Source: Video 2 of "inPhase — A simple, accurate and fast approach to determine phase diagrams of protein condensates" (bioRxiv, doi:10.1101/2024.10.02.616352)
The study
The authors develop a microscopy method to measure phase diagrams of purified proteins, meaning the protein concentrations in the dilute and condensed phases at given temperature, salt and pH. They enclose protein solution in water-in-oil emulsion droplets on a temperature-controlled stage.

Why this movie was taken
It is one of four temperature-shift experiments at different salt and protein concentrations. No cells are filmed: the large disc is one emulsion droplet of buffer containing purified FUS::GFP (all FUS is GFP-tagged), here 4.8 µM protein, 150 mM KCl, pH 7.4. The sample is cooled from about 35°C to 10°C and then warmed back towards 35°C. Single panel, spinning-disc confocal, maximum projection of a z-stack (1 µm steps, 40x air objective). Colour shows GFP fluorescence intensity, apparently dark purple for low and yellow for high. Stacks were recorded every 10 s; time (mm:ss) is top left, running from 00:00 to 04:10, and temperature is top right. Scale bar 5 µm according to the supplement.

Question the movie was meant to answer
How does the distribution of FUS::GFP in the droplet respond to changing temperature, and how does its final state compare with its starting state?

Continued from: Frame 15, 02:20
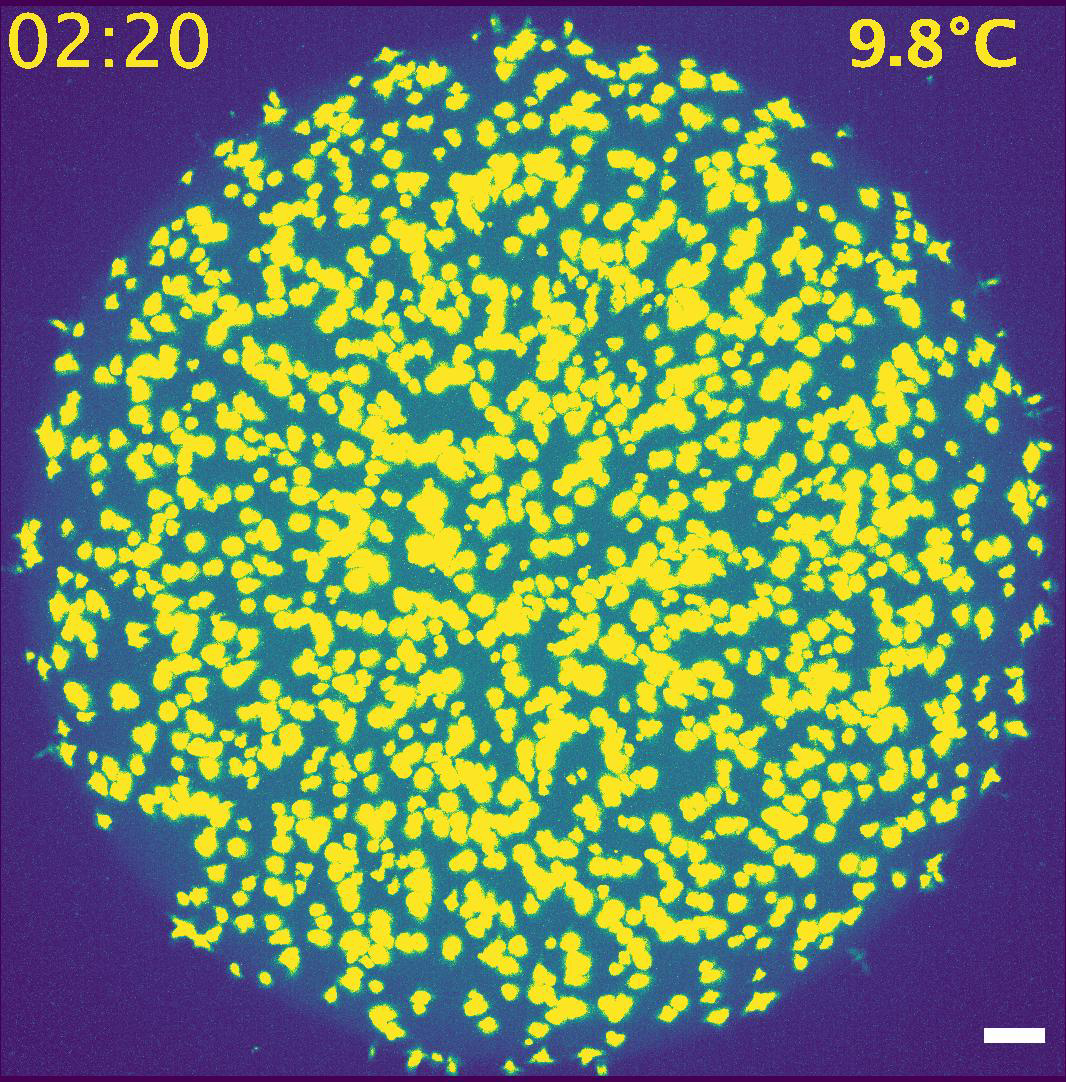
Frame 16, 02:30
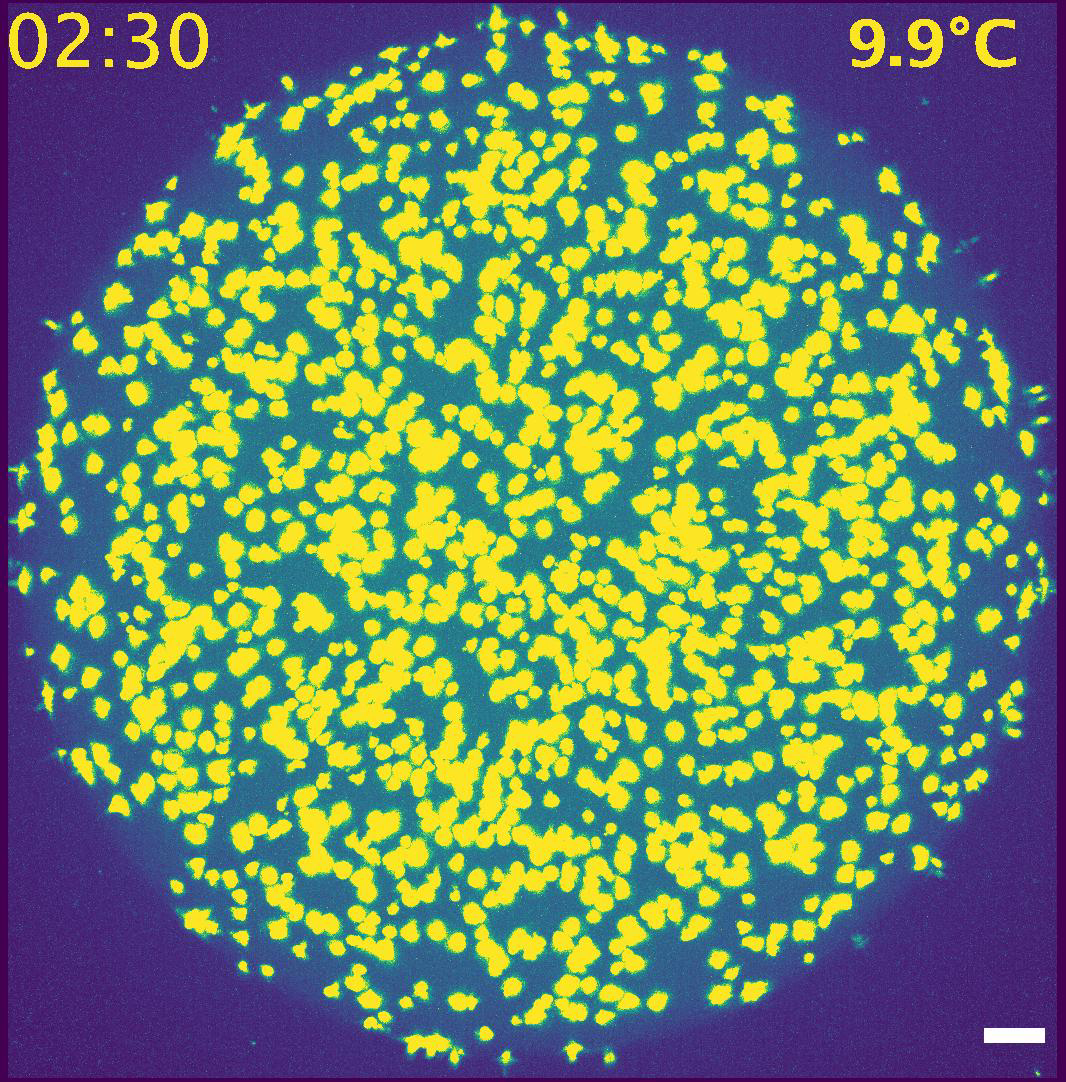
The FUS::GFP system is holding at its cold two-phase state. Temperature has bottomed out and stands at 9.9°C, so almost nothing is driving protein across the drop surfaces. The dilute phase changes by less than 1%, most drops remain about 1.5–2 µm wide, and neither new small drops nor dissolution is evident. Exchange of FUS between the phases probably continues, but with roughly equal flow in and out. This plateau supports the earlier view that net condensation was following the cooling, with little lag left.

Single drops again cannot be followed, even without a temperature change, so thermal motion, perhaps with residual flow, keeps them mobile. The pattern of crowded and open regions changes more slowly. The broad group near the middle is still there, in altered outline, and much of the coarse arrangement is shared with ten seconds ago. Drops diffusing a few micrometres would blur their own positions while leaving larger groups partly in place, so this does not require a gel-like network; sticky clusters that deform and drift would fit as well. Any coarsening by fusion is too small to see over this interval.

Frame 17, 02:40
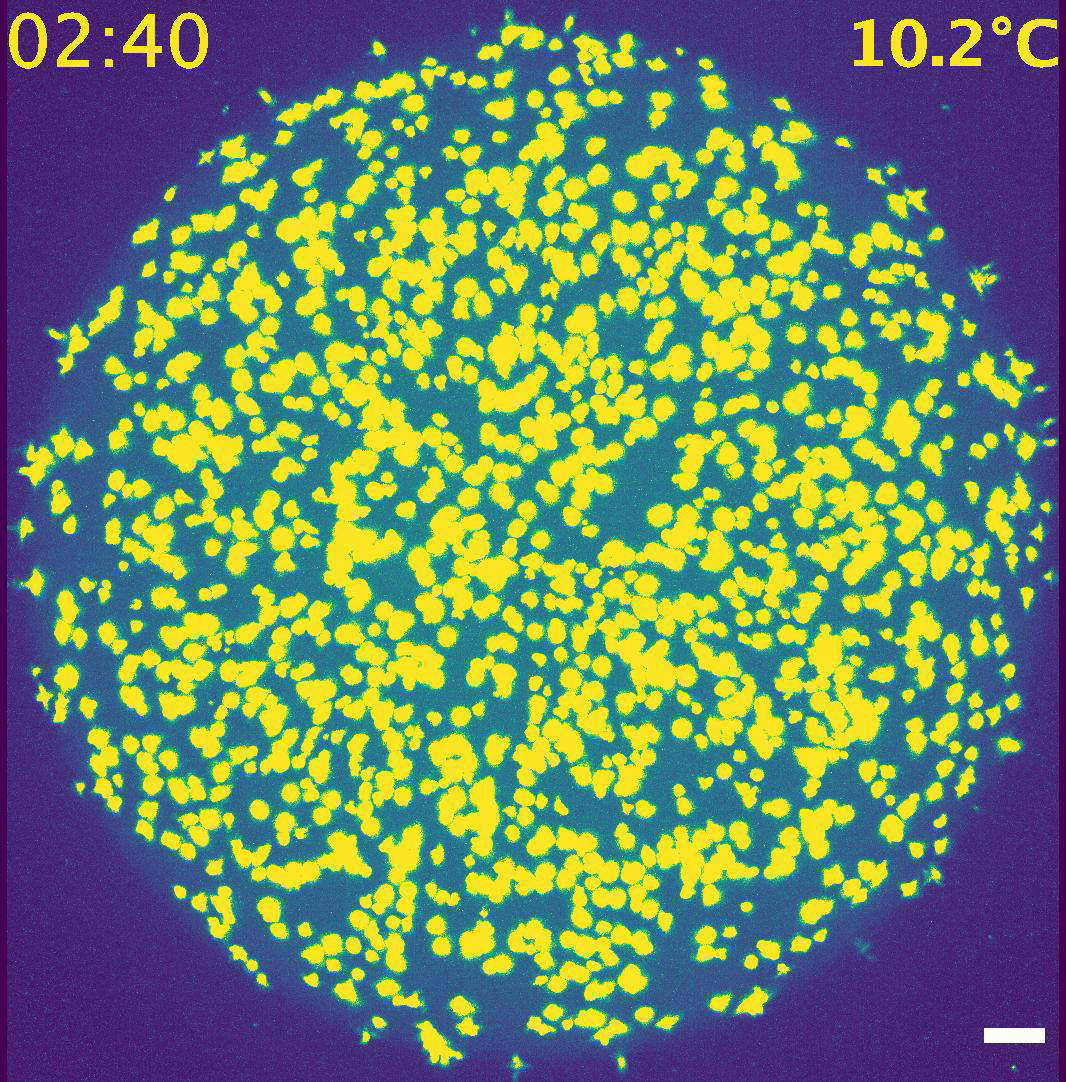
The FUS::GFP system is still in its cold two-phase state, although the temperature has turned and risen slightly to 10.2°C. Solubility should now be creeping up, so net flow of protein should reverse from condensing to dissolving. A 0.3°C rise would release very little FUS, though, and none is detectable: the dilute phase is as bright as before, most drops remain about 1.5–2 µm wide, and small drops are no more or less common than ten seconds ago. Saturated display would also hide a slight loss from the dense phase.

Individual drops have moved again. The large group near the middle has loosened, and an open gap has widened beside it, yet the coarse pattern of crowded and empty regions still resembles the last view. Groups that change shape and break up over tens of seconds argue for mobile drops in a fluid dilute phase rather than a rigid connected network, but do not show whether individual contacts are sticky. With no clear coarsening during the hold, this is effectively the starting point for testing reversal.

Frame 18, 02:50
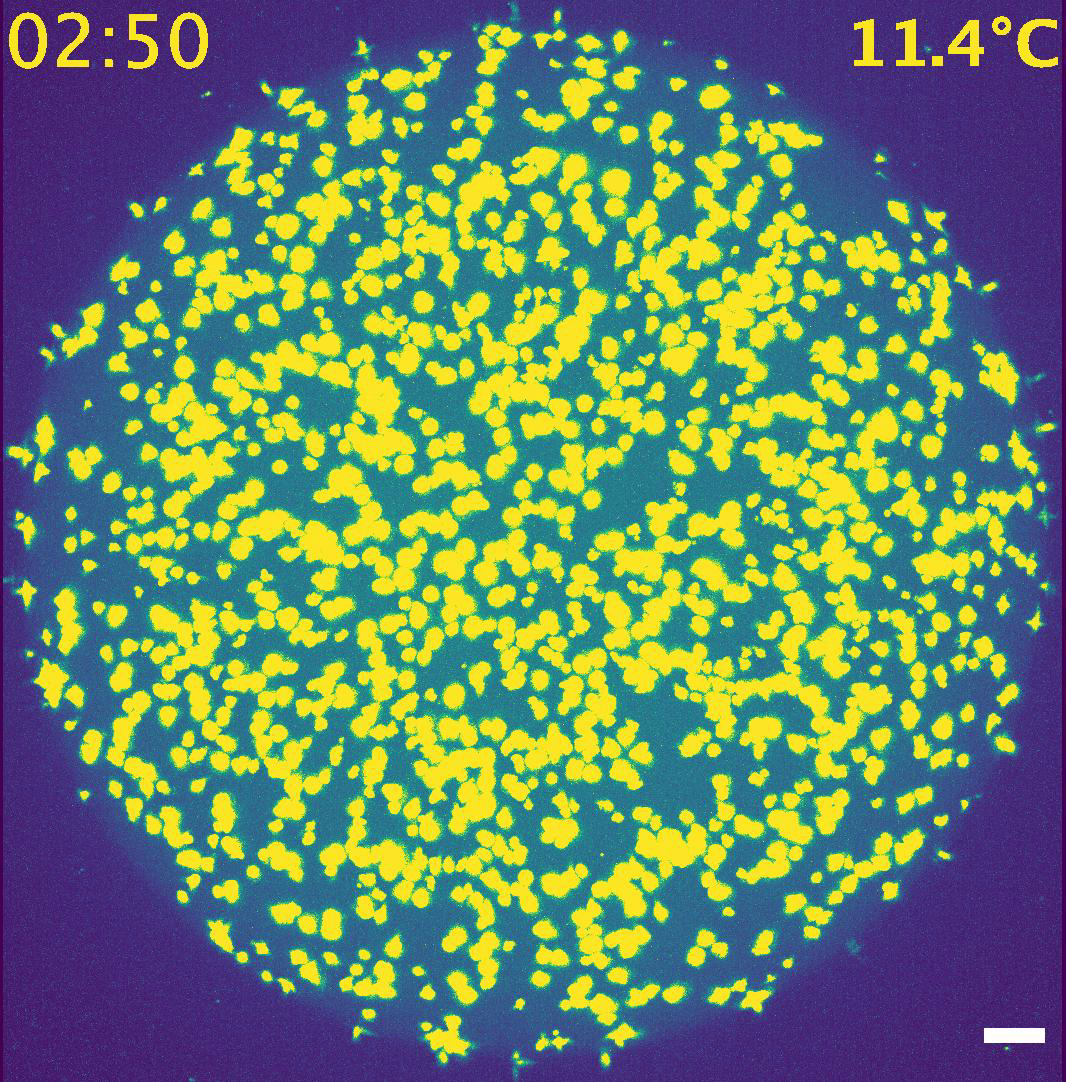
The FUS::GFP system is being warmed in earnest, by 1.2°C to 11.4°C, and its drops are beginning to give protein back, although it remains deep in its two-phase region. Unlike condensation, shrinkage needs no nucleation, so FUS can leave every drop surface at once as solubility rises. The signal between the drops brightens by about 3%, from the middle to the rim, the first rise since bulk condensation, and the drops cover about a twentieth less of the droplet. GFP probably dims slightly on warming, so the gain suggests real release. Most drops still look about 1.5–2 µm wide: losing a tenth of a drop's volume narrows it by only about 3%.

The temperature now nearly matches that at 02:00 on the way down, and the drops are of similar size, but the dilute phase is dimmer, about 7% below its signal then. Condensation was probably still catching up with the cooling at 02:00, so the state already depends on thermal history.

Single drops have moved again, while lobed groups and chains remain and the gap near the middle is still open. Mobility therefore persists, but whether contacts within groups are reversible still awaits further warming.

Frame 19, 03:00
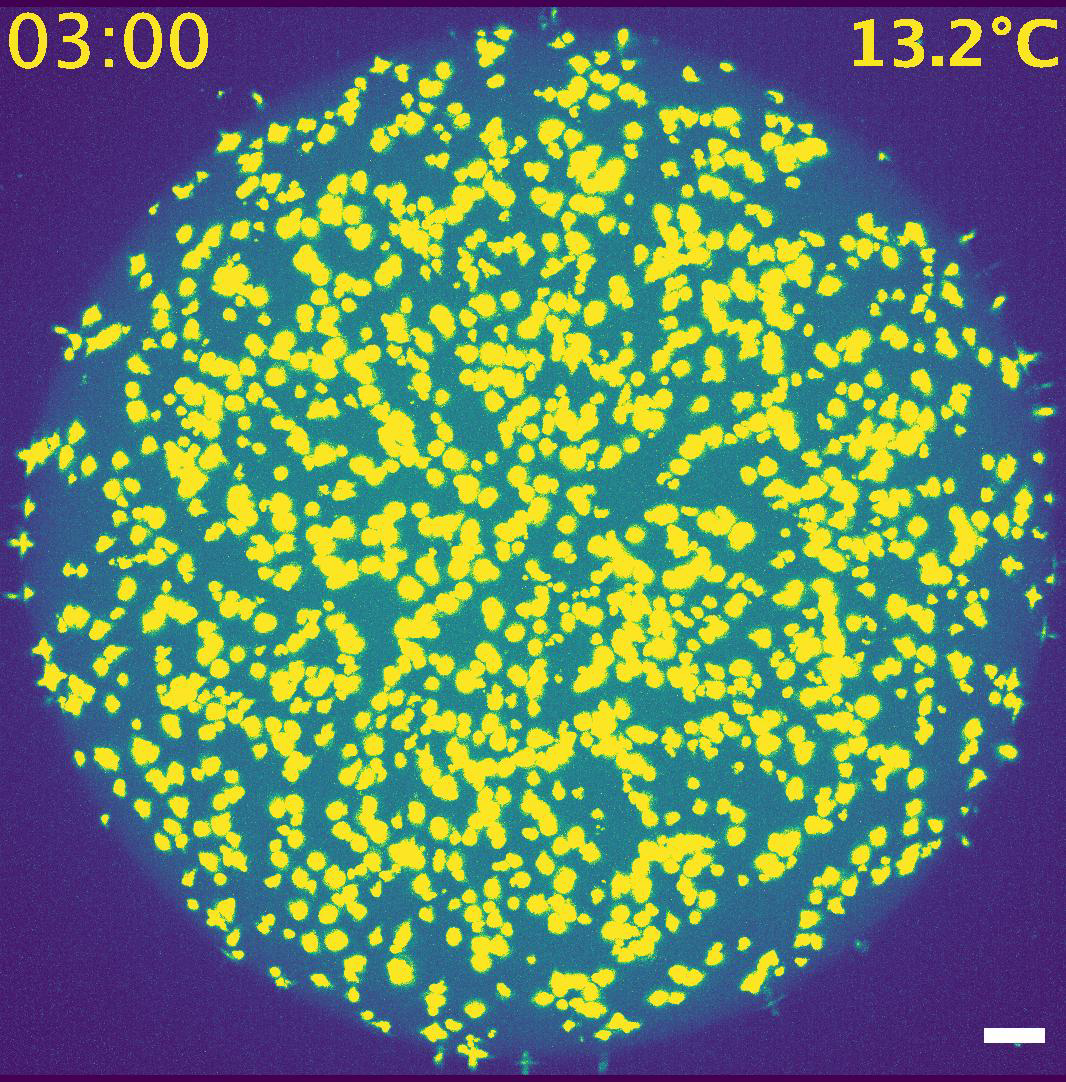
The FUS::GFP drops are now clearly giving protein back to the dilute phase. As the temperature rises by 1.8°C to 13.2°C, the weak FUS contacts become less favourable and solubility climbs. The signal between the drops brightens by a further 6%, about twice the previous gain. GFP usually dims a little when warmed, so this points to real release of FUS, although out-of-focus light from the drops could contribute to the level.

The drops themselves remain mostly about 1.5–2 µm wide and still number in the hundreds. They cover about a tenth less of the droplet, as expected if every surface sheds a little protein, but saturation hides modest losses.

At nearly the same temperature during cooling (12.9°C, 01:50), most drops were smaller, about 1–1.5 µm, and the dilute phase was clearly brighter. That difference need not mean irreversible assembly: condensation was then lagging behind cooling, dissolution may now lag behind warming, and fusion may have coarsened the drops in between. Single drops have moved again, so they remain mobile, but clusters persist.

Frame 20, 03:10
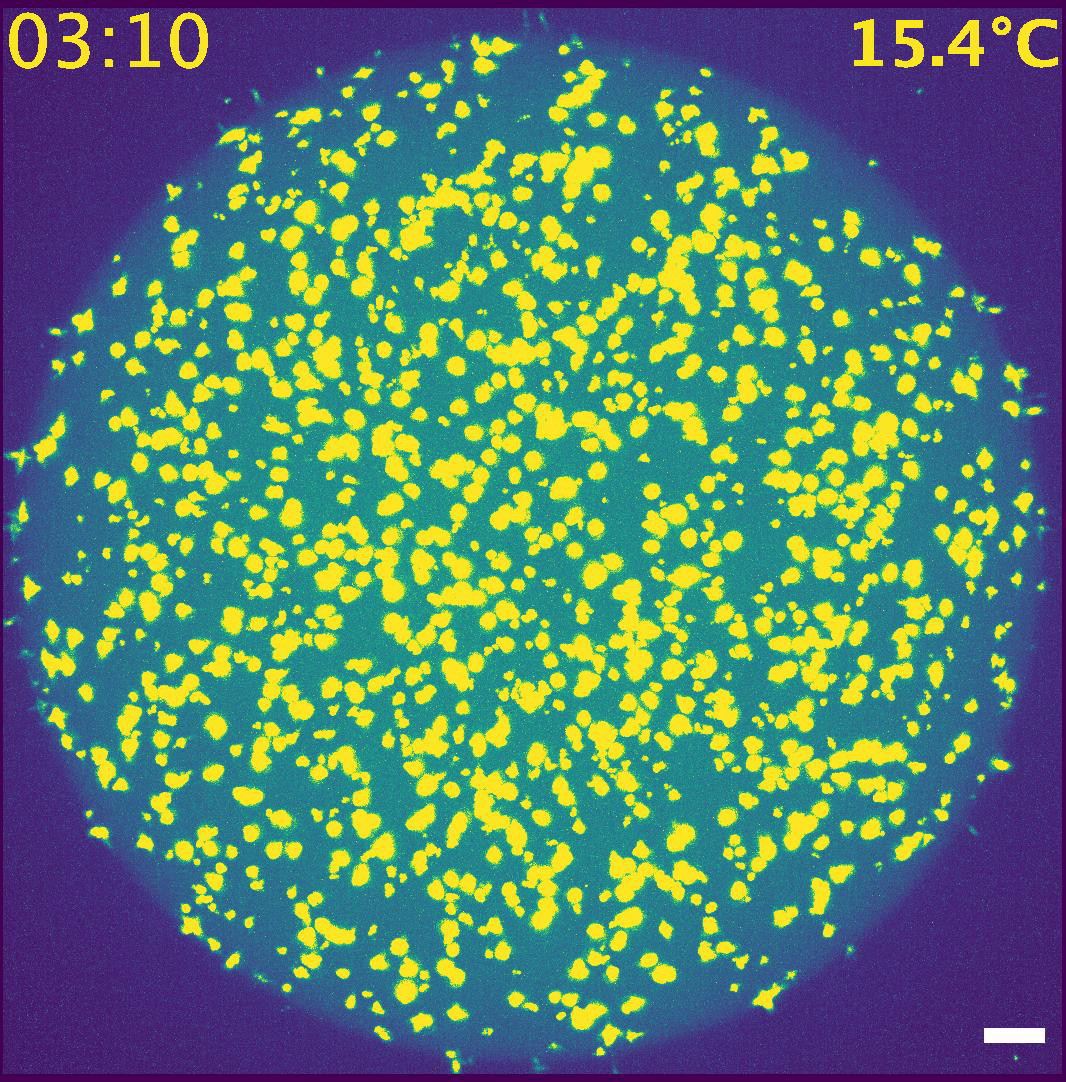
The FUS::GFP drops are dissolving faster: warming by 2.2°C to 15.4°C has raised solubility enough for protein to leave the dense phase well ahead of its return. Most drops have narrowed, to roughly 1.2–1.7 µm, and together they cover about a fifth less of the droplet. The dilute phase between them brightens by nearly a tenth, similarly from the middle to the rim, as expected if drops everywhere are releasing protein. As GFP should dim on warming, loss from the drops with gain around them strengthens the case for release. Saturation makes the amount uncertain, since a fainter halo alone would narrow a drop's outline.

Hundreds of drops remain, so they are shrinking together rather than vanishing one by one. Lobed clusters and chains are fewer and more drops stand alone. This favours overlap or reversible contacts over a permanent network, although smaller drops also overlap less by chance.

Drops remain larger than at 15.0°C during cooling, when they were about 1 µm and still growing. Delayed nucleation then, and lagging dissolution now, could explain this difference.

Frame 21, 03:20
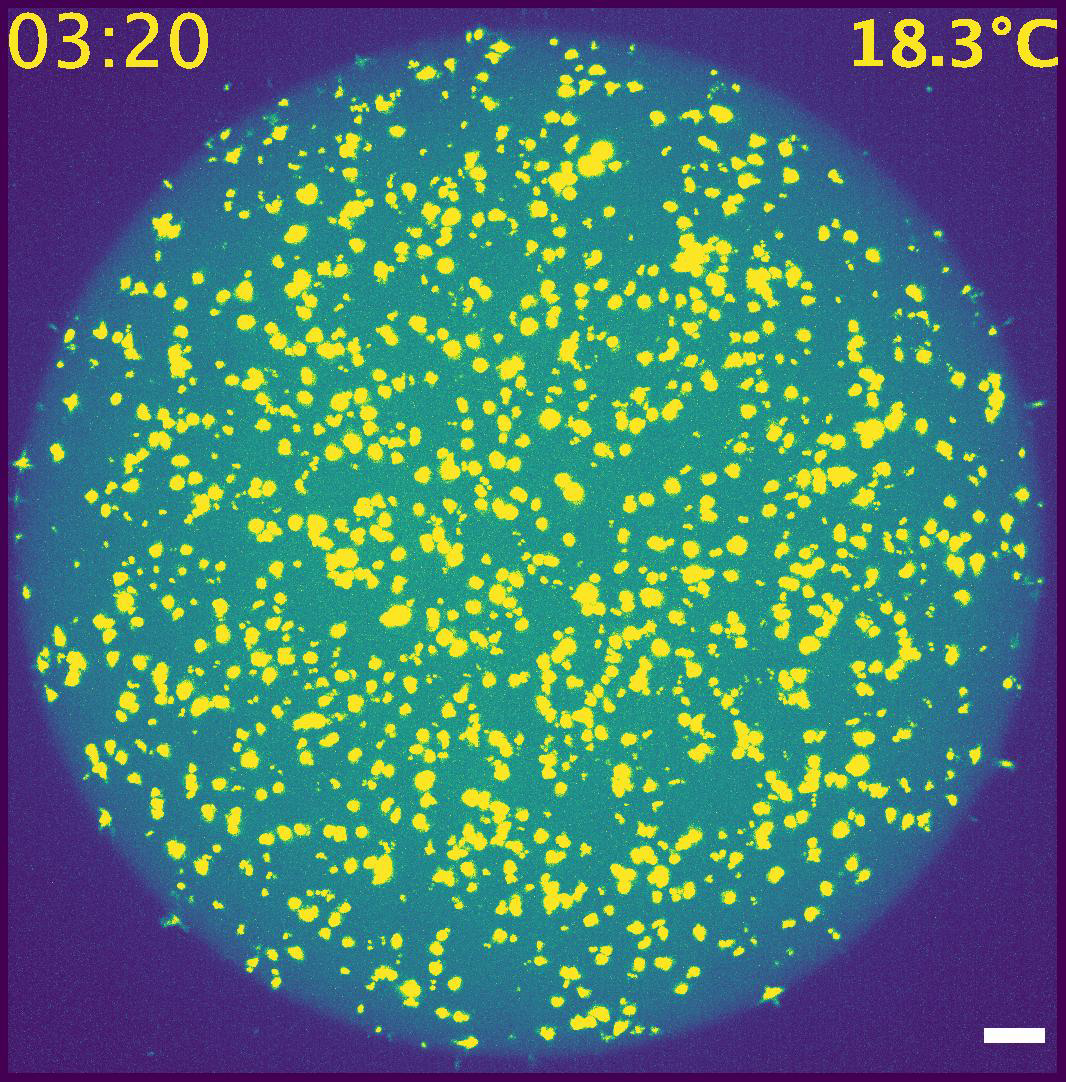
The FUS::GFP drops are dissolving faster as warming speeds up, by 2.9°C to 18.3°C. Solubility keeps climbing, so the dilute phase can hold more protein and each drop loses FUS from its surface. Most drops have narrowed again, to about 1–1.4 µm, and cover clearly less of the droplet, while the protein between them brightens slightly despite the dimming expected of warmer GFP. Hundreds still shrink together. The small specks among them could be drops close to vanishing or drops that moved during the stack.

At 17.6°C during cooling there were only sparse, small assemblies, so the system's state depends on its history. Cooling probably left the solution supersaturated before bulk nucleation, which would put the true boundary above the 15–17.6°C burst. Slow dissolution, or a sample lagging behind the temperature reading, would widen the gap in the same direction.

Large clusters are scarcer, which further favours reversible contacts or chance overlap, though some groups and chains remain.

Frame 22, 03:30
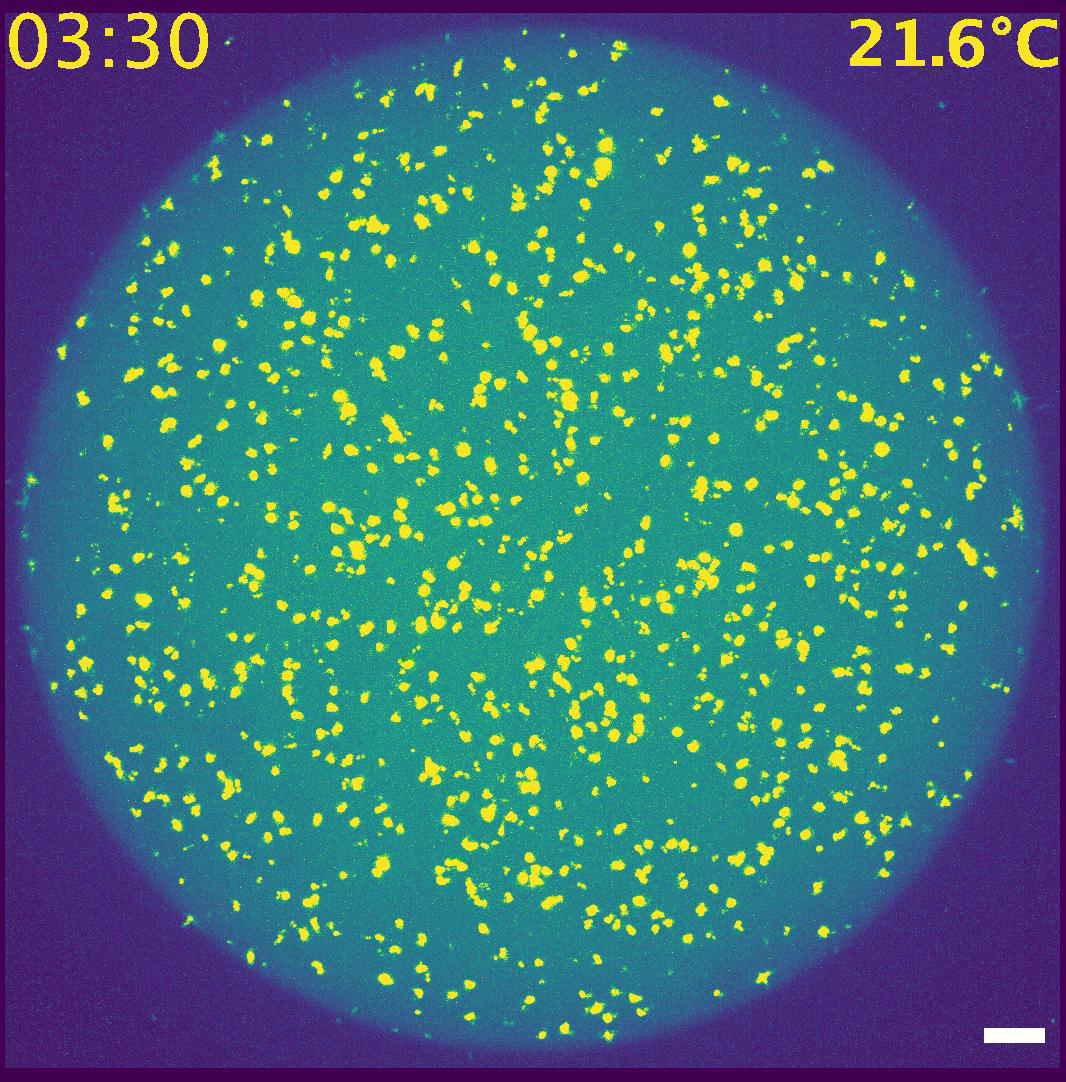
The FUS::GFP drops keep dissolving as the fastest warming step so far, 3.3°C to 21.6°C, raises solubility further. Most have narrowed to about 0.8–1.1 µm and the droplet is visibly emptier. The dilute phase brightens slightly at most, but warmer GFP should be dimmer, so this still fits release of protein. Drops now also seem fewer: shrinkage at every surface should eliminate the smallest first, because they hold least protein for their area, although less visible drops could simply be falling below the display threshold.

Hundreds nevertheless survive, whereas at 21.1°C during cooling there were only dozens of specks. Drops this small could probably dissolve within seconds if the surroundings were well below saturation, so their survival suggests that the true boundary lies above about 21°C and that delayed nucleation explains much of the difference. A sample cooler than its reading remains possible.

Large lobed clusters have largely given way to single drops and small groups, further weakening the case for a permanent network.

